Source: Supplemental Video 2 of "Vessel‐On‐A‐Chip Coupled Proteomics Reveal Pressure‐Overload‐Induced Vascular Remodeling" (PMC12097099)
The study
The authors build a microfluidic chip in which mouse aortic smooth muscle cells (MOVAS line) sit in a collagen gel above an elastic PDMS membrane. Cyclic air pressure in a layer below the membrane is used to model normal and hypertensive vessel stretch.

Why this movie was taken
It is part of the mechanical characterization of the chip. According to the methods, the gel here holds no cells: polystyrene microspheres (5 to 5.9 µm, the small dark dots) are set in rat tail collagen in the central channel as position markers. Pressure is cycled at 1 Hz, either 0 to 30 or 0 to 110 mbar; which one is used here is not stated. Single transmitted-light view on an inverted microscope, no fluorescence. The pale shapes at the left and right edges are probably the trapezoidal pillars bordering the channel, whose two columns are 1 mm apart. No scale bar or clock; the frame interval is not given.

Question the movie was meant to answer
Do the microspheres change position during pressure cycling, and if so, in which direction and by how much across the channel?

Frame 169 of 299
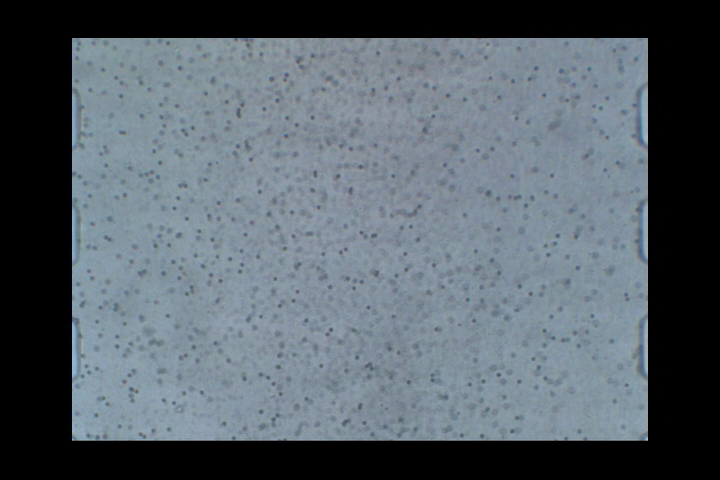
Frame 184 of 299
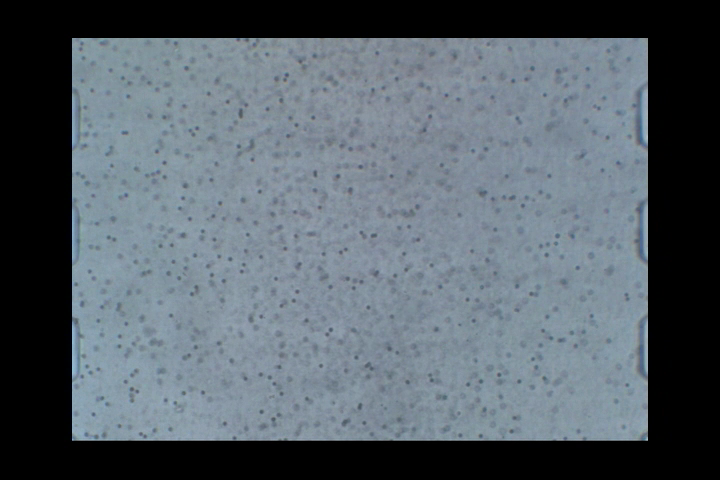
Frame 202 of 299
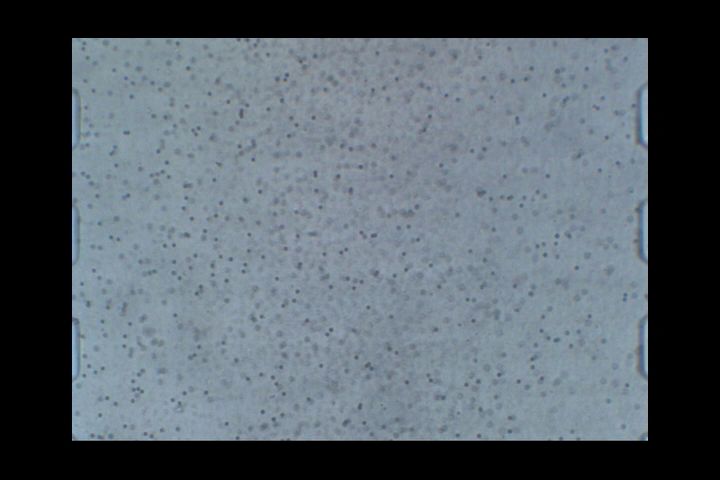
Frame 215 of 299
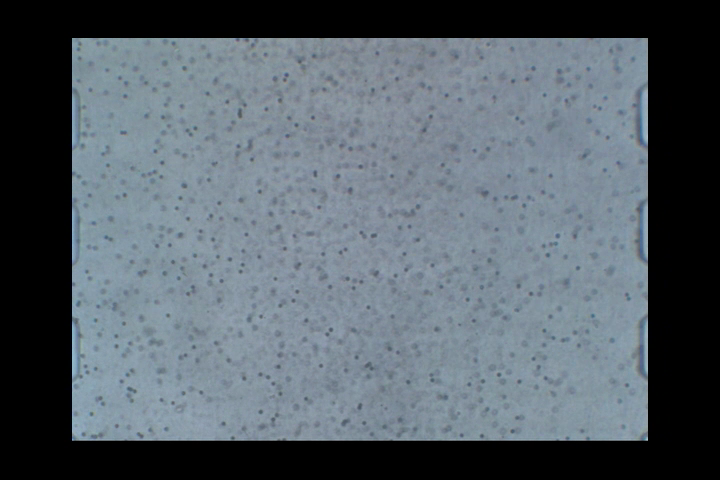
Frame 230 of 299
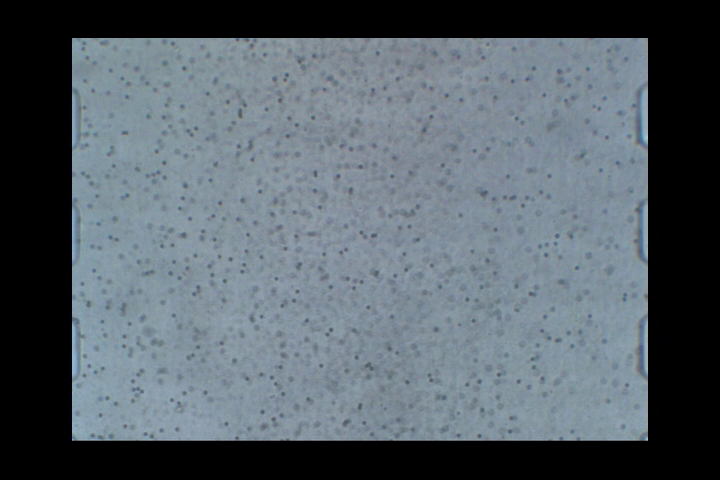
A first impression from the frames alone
Equally sharp neighbouring beads fall into moving and nearly stationary groups. Seen: in the left close-up some sharp beads keep their place throughout, while equally sharp beads nearby shift by up to about 20 µm between the outward and inward images. Some very blurred beads are also nearly still. The kymograph has an unbroken track close to beads that enter and leave the line each cycle. Inference: blur alone does not predict mobility, so a smooth dependence on depth may not be the whole explanation. The stationary beads could sit on a rigid surface within the depth of focus, lie loosely in pores or fluid, or mark gel bonded to the ceiling. For cells, this would mean that strain at one in-plane position may range from almost none to the maximum.

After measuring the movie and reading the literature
Gel beads move most between the two walls
In a pulsating gel-filled chip, neighbouring beads can be nearly still or swing about 24 µm each beat, and how blurred they are suggests that the gel is held at floor and ceiling and slides sideways most in between, though depth itself was never measured.

No depth was measured in this movie, so everything said here about depth is inferred from blur, and only 160 of 486 flank detections had a clean enough blur fit.

What is seen is clear. After allowing for five-fold repeated frames, I followed beads with the common pressure rhythm. On the flanks the fastest swing 13-14 px, about 24 µm if the pillar columns are 1 mm apart. Yet 18 of 112 sharp beads there move less than 1 px, one of them 13 px from a bead that moves 13.2 px. Position-time plots of six pairs show straight beside zigzag tracks.

The first reader's two groups are not seen among sharp beads: 151 of them fill the range from still to fastest without a gap, although the very sharpest are skewed toward small motion. Still and moving beads are mixed in the plane as if shuffled. There is a cluster of motionless blurred objects, partly perhaps a detection bias or dirt.

The reader also doubted that depth explains the difference. Blur does predict motion, but as an arch. On the right, nearly maximal movers are 0 of 11 among the sharpest beads, 9 of 9 at intermediate blur and 5 of 14 among the blurriest; on the left they are 6 of 8 at slight blur and 0 of 17 at the blurriest. A profile with no motion at both faces fits better than three monotonic ones on both sides, also under cross-validation. Against it, a simple quadratic adds almost nothing on the left, the fall on the right is lost in the strictest subset and the far-wall zero there rests on few beads. A supporting sign, blur changing within the cycle, did not survive an isolation check and is dropped.

My reading, at about 75%, is that gel held at floor and ceiling is squeezed sideways and slides most in between; still sharp beads lie near the wall closest to focus. The refuting condition set by the reader was a monotonic relation with no still group; the answer is a smooth relation that is not monotonic.

Video 1, with cells, shows a similar spread but no distinct still group.

The paper reports the scatter as SD bars and says z motion could not be measured, without a cause in the passages read. Fixed gel boundaries straining least is stated for another chip, and the mechanics are textbook. What remains is a caution for this chip: in-plane position alone does not tell what a cell felt. A z-stack would decide.

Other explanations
1. Excursion rises monotonically with depth (moving membrane, fixed ceiling): about 10%. Three such profiles fit worse on both sides. It also predicts fastest beads at the blurry end when focus is mid-gel; seen 0 of 17 left, 5 of 14 right. A profile peaking off-centre was not tested and would be a variant of the favoured reading.
2. Two discrete populations, bonded and free: about 5%. No gap in 151 sharp beads.
3. Loose beads in pores or fluid: about 3%. Still tracks are straight for the cycles plotted; they would not give the arch. Not tested with linked beads.
4. Gel bonded to the ceiling: half contained in the favoured reading (one wall). As a patch in the plane it is not supported by 154 near pairs.
5. Dust or false detections: for sharp still beads unlikely (bead-like profiles; mean static patterns of the two movies r=-0.01). But the Video 1 signal at the 18 sharp still sites is higher than 9 px aside (1.25 vs 0.55); Video 1 is full of cell texture, so I do not read this as dust, but it was not followed up. Some blurred still objects may be dirt on the chip; untested. Rival 5 and unknowns about 7%.

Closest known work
PMC12097099 (source, opened): same movie; reports scatter and little y motion (about 0.9%).
PMC9985038 (passages opened), nearest: stretched hydrogel vessel chip, states that the fixed boundary of the hydrogel experienced the least strain. Same principle; no marker motion through depth in the passages read.
PMC6481729 (passages opened): pressure-actuated cardiac gel chip described as uniform uniaxial strain of about 12%; the mechanical evidence is in an earlier paper not read.
PMC11656284 (opened): returned only references to compression-gradient and multidirectional cartilage chips (Paggi 2020, 2022), not read; they could contain the same point.
PMC13024678, PMC13208784 (search openings only): bead calibration of membrane strain.
Sideways bulging of a compressed layer bonded on both faces is textbook mechanics (established knowledge; a check found no matching paper). What is left as new: bead evidence for it in this chip, where it may account for part of the reported scatter.

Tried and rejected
Mixture models for two sharp groups. Signed depth from colour or halo (uninformative). Contrast as sole blur measure (affected by motion and overlap). Regional image shifts (average over layers). Blur change within the cycle as a membrane marker (not robust to isolation; dropped). Time lag between classes (none consistent). Pressure setting: my 3.6 ± 2.9% over 339 detections is nearer the 30 mbar value but includes many still objects and does not settle it. Lines at even pixel values in Video 1: probably interpolation artefacts, ignored.

